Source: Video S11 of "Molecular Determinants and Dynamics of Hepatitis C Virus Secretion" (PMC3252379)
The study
The authors combine an RNAi analysis of host membrane-trafficking genes with live imaging of hepatitis C virus (HCV) core protein in human hepatoma Huh-7.5 cells, to study how the virus leaves the cell. Core carries a small tetracysteine tag (TC-core) that binds biarsenical dyes.

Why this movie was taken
It is one of a set in which TC-core is imaged together with a host marker; here the marker is dextran, added to the medium before imaging and used as a label of vesicle contents. Cells were electroporated with TC-core viral RNA and imaged live at 72 h on a spinning disk confocal (100x objective, 37°C). According to the legend of the matching whole-cell image, TC-core is green (FlAsH) and dextran is red; the main figure legend is less clear about the dye. The methods name the dextran as "phrododextran". The frames are a small cropped region of one cell, single merged panel. The two channels were exposed in turn (200 ms each) every 2 s; no clock or scale bar is printed.

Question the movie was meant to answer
How do core puncta and dextran-labelled structures behave relative to each other over time?

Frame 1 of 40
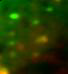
These Huh-7.5 hepatoma cells have carried replicating HCV RNA for 72 h, so they are making core, the capsid protein. In infected cells generally, core gathers on lipid droplets and the adjoining ER, where RNA is packaged; enveloped particles then bud into the ER lumen and leave by vesicular traffic. Dextran normally enters by fluid-phase uptake and fills endosomes, then lysosomes, though here it serves as a label of vesicle contents. The movie asks whether core puncta merely pass dextran-filled compartments or travel with them: shared movement would be much stronger evidence of association than a single overlap.

At this moment, core exists in several states. One intense punctum and several weaker ones carry core with little dextran, within a haze of core signal that is probably ER-associated or out-of-focus protein plus dye background. A central, slightly elongated structure carries both labels, with dextran relatively stronger at one end, and a much brighter double-labelled body sits at the crop's edge. Fainter dextran-rich patches lie nearby with little core. Double-labelled structures could be core inside a dextran vesicle, core on its surface, or two neighbours below the resolution limit. A core punctum could be virus, a small lipid droplet or a protein cluster, and no motion can be judged yet.

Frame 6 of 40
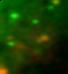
Most core-bearing structures are held nearly in place over this interval, roughly 10 s if each frame is one 2 s cycle. The core-only puncta shift by less than about their own width, more like tethered or crowded jiggling than a motor-driven run. In other work, core on large lipid droplets is also nearly immobile, whereas droplet-free core puncta travel along microtubules (PMC3197604), so stillness now doesn't rule out transport.

The central structure keeps core and dextran together through small changes in outline, which makes a chance crossing less likely, although two stationary neighbours would look the same. A second double-labelled structure, barely in view at the start, enters further by the third frame and then lingers, its two labels shifting together: a first, short hint of co-movement. A small dextran-bearing patch also closes part of its distance to the lower core punctum over frames 4-6; that punctum itself carries little dextran.

The brightest core punctum dims while two others brighten, so bleaching alone can't explain the changes; movement through the focal plane probably contributes. The large edge body now looks more dextran-dominated, but this needn't mean that core has left it.

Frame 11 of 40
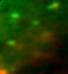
A core punctum makes the fastest run so far, ending beside the large dextran-rich body. It stands out from the haze in frame 8 and covers about two and a half punctum widths by frame 11, in steps that shorten as it nears the body. A one-way, slowing approach suits motor-driven movement ending at a docking site; in other work core puncta travel on microtubules and nocodazole stops them (PMC3197604). Where it set out can't be traced, and its dextran is too faint to judge.

The double-labelled structure near the crop's edge also makes an abrupt move. It holds nearly still until frame 10, then shifts inward within one frame to touch or overlap a core punctum that has stayed put. Core and dextran shift together, strengthening the hint of shared movement, and the stationary neighbour argues against whole-cell drift. Contact alone doesn't show fusion.

The small dextran patch that was approaching the lower core punctum reaches it at frame 8 and is no longer separate. The punctum's dextran, relative to core, rises about threefold by frames 9-10 and dips in frame 11: probably a dextran compartment docking there. The central structure loses its core-rich extension, then fades in both labels by frame 10, so its earlier overlap is weaker evidence of one shared compartment.

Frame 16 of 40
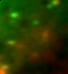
The double-labelled structure and the core punctum it reached now separate, so their contact was reversible, with no lasting fusion. The structure wavers against its neighbour through frame 13, then withdraws over frames 14-15, opening a gap that partly closes again by frame 16. Its core and dextran leave together, further evidence of shared transport. The labels look slightly offset, but dextran lies nearer the punctum in frame 14 and on the far side in frames 15-16. A shift this small and changeable is at the limit of the compressed colour, so it can't show core on one side of a vesicle.

The core punctum that ran to the large dextran-rich body probably settles against it. A punctum there draws in over frames 12-13, brightens in both labels by frame 14 and stays distinguishable through frame 16. This looks like docking of an arrival without merging; some of its dextran signal may spill over from the body.

The lower core punctum keeps about as much dextran relative to core as in frames 9-10, roughly three times the level in the core-only puncta, through frames 12-16. A separate dextran patch stays beside it. Close, lasting association with a dextran compartment is therefore more likely than a passing overlap. Dextran at the central site strengthens again with little core, in two poorly resolved parts, fitting refocusing.

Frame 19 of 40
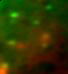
The double-labelled structure keeps withdrawing and leaves the field by frame 19, while the core punctum it had touched stays behind, edging only slightly away. The punctum shows little dextran, so the encounter left no sign of content transfer. In frame 17 the departing structure looks dextran-dominated. Because it is half out of view and the channels are exposed in turn, this may not be real, but core could also have separated.

At the central site, core becomes visible with dextran again, probably brought in from below. A faint core spot appears just below the site in frame 17 as a dextran patch beneath it shifts the same way and the resting place of that patch empties. In frame 18 two double-labelled parts sit close together; by frame 19 a small core-bearing punctum is back at the lower end, near where the spot was. An approach, brief contact and partial retreat by a neighbour explains this sequence better than a piece pulling away, although the dim spots can't be followed with certainty.

The lower core punctum still carries raised dextran relative to core, beside its separate brightening neighbour. The two remain distinct, so this neighbour need not be the source of the punctum's dextran.

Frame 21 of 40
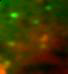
The small double-labelled punctum beside the large dextran-rich body now edges away from it, so their encounter looks reversible or only loosely tethered. It moves out steadily over frames 19-21, by roughly a quarter of its width per frame and far more slowly than the run that had brought a core punctum to this spot. A weak bridge of signal still joins it to the body, whose glow is too strong here to say whether core or dextran leads. Because an arrival was seen at this place, a visitor leaving is the likelier reading, but a piece leaving the body is not excluded.

At the central site, the lower core-bearing punctum doesn't continue to separate: it and the dextran-rich upper part shift slightly together and keep a similar spacing. This favours a tethered pair, or simply neighbours in the same crowded cytoplasm.

Dextran background rises across the whole crop, even over the dark area, so a general shift toward dextran in weak structures need not mean uptake. Against its local surroundings, the lower core punctum still holds clearly more dextran than the core-only puncta. The brightest core punctum stays put.

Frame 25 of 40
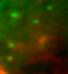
The small double-labelled punctum now separates clearly from the large dextran-rich body. The bridge of signal is lost over frames 22-23, and the punctum then continues away in short steps, though the body's own retreat widens part of the gap. Core and dextran stay together outside the body's glow, so spillover can't explain all of its dextran. Once it is clear, in frames 24-25, the two labels coincide to within a small fraction of its width, and its dextran relative to core is about three times that of the core-only puncta. This makes a small compartment carrying both labels more likely, whether it budded from the body or, given the earlier arrival, only visited it.

The lower core punctum holds its raised dextran through frame 24 while the neighbouring patch remains distinct, then begins to lose it in frame 25. The association has lasted about 34 s, too long for a simple crossing, so a dextran compartment on or against the punctum is likely.

At the central site, the core-bearing lower part fades while the upper part stays dextran-dominated, which suggests loss of focus rather than core transfer. The brightest core punctum dims in place.

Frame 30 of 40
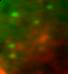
The small double-labelled punctum keeps moving away from the large dextran-rich body, then slows almost to a stop. It takes short steps over frames 25-28, with core and dextran moving as a unit, and then only edges along. The body now stays nearly put, so most of the widening gap is the punctum's own travel. Its labels coincide in nearly every frame and their ratio hardly changes, which strengthens the case for one small carrier holding both. Its whole departure averages about a tenth of its width per second, which suits tethered or intermittently motor-driven movement better than a long microtubule run. It has also come closer to the lower core punctum without touching it.

That lower punctum loses most of its dextran signal: it dips in frame 26 and falls to the level of the core-only puncta in frames 29-30. In those last two frames a small dextran patch is distinct beside it again, on the side from which one had arrived in frame 8. A compartment that had docked and now detaches would explain both changes, though the patch's identity can't be proved.

At the central site, the dextran-rich part briefly elongates, then becomes compact again, probably through deformation or refocusing. A faint spot below it in frame 30 is too weak to call a separating piece. The brightest core punctum remains fixed.

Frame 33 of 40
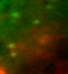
The small double-labelled carrier takes another quick step, away from the large dextran-rich body and toward the lower core punctum. It hardly moves through frame 31, jumps about half its width in frame 32, then slips back a little over a third of that by frame 33. Core and dextran make both moves together, again supporting a single small carrier. A pause, step and partial recoil would suit a motor pulling against a tether, or a carrier jostled by nearby membranes; a net gain this small can't separate these.

The lower core punctum stays put, and a narrow gap remains, so no fusion is evident. Its dextran returns from frame 31, before the carrier steps closer, just as the small patch beside it stops being distinct. That step therefore can't be the cause; the patch meeting the punctum again is likelier. The repeated joining and parting suggest contact between two bodies rather than dextran held inside the punctum.

Dextran at the central site becomes dimmer and more diffuse, and two upper core puncta, including the brightest, dim without travelling. Defocus or bleaching is likelier than loss of content.

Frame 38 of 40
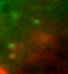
The small double-labelled carrier keeps sliding back from the lower core punctum, giving up all of its frame 32 advance by about frame 37. Most of the slip comes by frame 34; it then creeps on and is almost still by frames 37-38. Core and dextran move as a unit, and the punctum stays in place, so the widening gap is the carrier's own travel. A jump followed by a slowing return fits recoil on an elastic tether better than directed transport toward the punctum, though random jostling could look alike.

The lower punctum's dextran falls again but stays variable, mostly about twice the level of the core-only puncta, while the carrier beside it holds a steady, higher mix. The carrier's dextran is therefore the more convincing as its own; the punctum's changing share still fits a dextran compartment in loose contact.

Dextran at the central site brightens, elongates, then spreads and dims, with no clear core or separating piece. The brightest core punctum fades in place and the uppermost nearly vanishes, but the one between them holds its signal. This makes defocus likelier than bleaching alone.

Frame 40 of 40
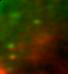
The small double-labelled carrier has all but settled, creeping only slightly farther from the lower core punctum over the last two frames. Core and dextran remain together as it nearly stops, well clear of the large dextran-rich body. This extends the slowing return and leaves a tethered carrier plausible, but such small shifts could also be jostling. Its signal leans more toward dextran in frame 40, while the punctum stays richer in core; one frame can't show that core is leaving. A faint core spot beside the large body, seen only in frame 40, is too weak to call a new carrier.

Dextran at the central site stays diffuse, with no resolved core partner, and the remaining core puncta stay in place.

Over roughly 80 s, then, core shows several behaviours: most puncta barely move, one ran quickly to the large body, two structures travel with dextran, and one fixed punctum meets and parts from a dextran patch. That supports core associating with some dextran-labelled vesicles. It can't show whether core is inside them, whether it is assembled virus, or whether they are leaving the cell.

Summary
Hepatoma cells replicating HCV RNA make core, which in infected cells gathers at lipid droplets and ER and also forms motile puncta (PMC3197604). Dextran labels vesicle contents, usually endosomes and lysosomes. Here, taking one frame per 2 s cycle, most core puncta barely moved for about 78 s, consistent with tethering.

A few structures did move. A core punctum ran about two and a half punctum widths to a large dextran-rich body at about 14-20 s, slowing as it arrived. A double-labelled structure stepped against a stationary core punctum at about 20 s, parted from it by 28 s and left the field by 36 s without visible fusion. A small double-labelled carrier, distinct beside the large body by about 30 s and possibly the earlier arrival, edged away and lost its bridge of signal at 42-44 s. It moved on in short steps, jumped toward another core punctum at 62 s, slid fully back and nearly settled by 78 s. Intermittent motor pulling against a tether could explain this, as could jostling. Meanwhile that nearly fixed punctum was met by a dextran patch at about 14 s, kept raised dextran for some 34 s, then lost and partly regained it. Core and dextran at the central site overlapped early and again briefly at 34-44 s, but did not stay paired.

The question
The movie answers partly. Some core travels with dextran, while most core puncta stay nearly still, most of them with little dextran. The best evidence is the small carrier: clear of the large body (frames 24-40), its two labels nearly coincide and share steps, a jump and a return, with about three times the dextran, relative to core, of the core-only puncta. The structure that reached and left a core punctum (frames 10-19) supports this, though it looked dextran-dominated in frame 17. The lower punctum (frames 8-40) shows a different relation, long but reversible contact with a dextran compartment. In other work, core with NS5A passes through early and late endosomes (PMC4048239), which would allow such meetings. Dextran background rose across the whole crop during the first half, so a general shift toward dextran is not evidence by itself. Two travelling double-labelled structures in one crop can't give a frequency, nor show whether core is inside vesicles, is virus or is being secreted.

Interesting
1. The carrier's jump and slowing return (frames 32-38) could be elastic recoil from a membrane or cytoskeletal tether. Confidence is low to moderate, from one event. Faster imaging with labelled microtubules, with and without nocodazole, would test it.

2. Core in the large dextran-rich body falls by more than half over the movie while its dextran stays bright; the average core-channel signal over the crop falls by about a fifth. A core punctum runs to this body (frames 8-11), and a small carrier with both labels leaves the same place (frames 18-28) several times more slowly than the run's fastest step. This could be a visit, with capture of dextran or core exchange at the contact, but core degradation in the body, defocus, bleaching, or separate arriving and leaving vesicles would also fit. Confidence is low. Volumetric imaging with a membrane marker, plus lysosomal inhibition, could separate these.

3. The lower core punctum gains dextran when a patch reaches it (frame 8), keeps it until about frame 25, and falls to the core-only level as a patch is again distinct beside it (frames 29-30). A dextran compartment may dock on a fixed core site without mixing. Confidence is moderate for the meeting and parting, and low for docking. Simultaneous two-camera imaging and correlative electron microscopy would test this, with lipid-droplet, envelope and LAMP1 labels to distinguish a droplet, virus or degradative cargo.

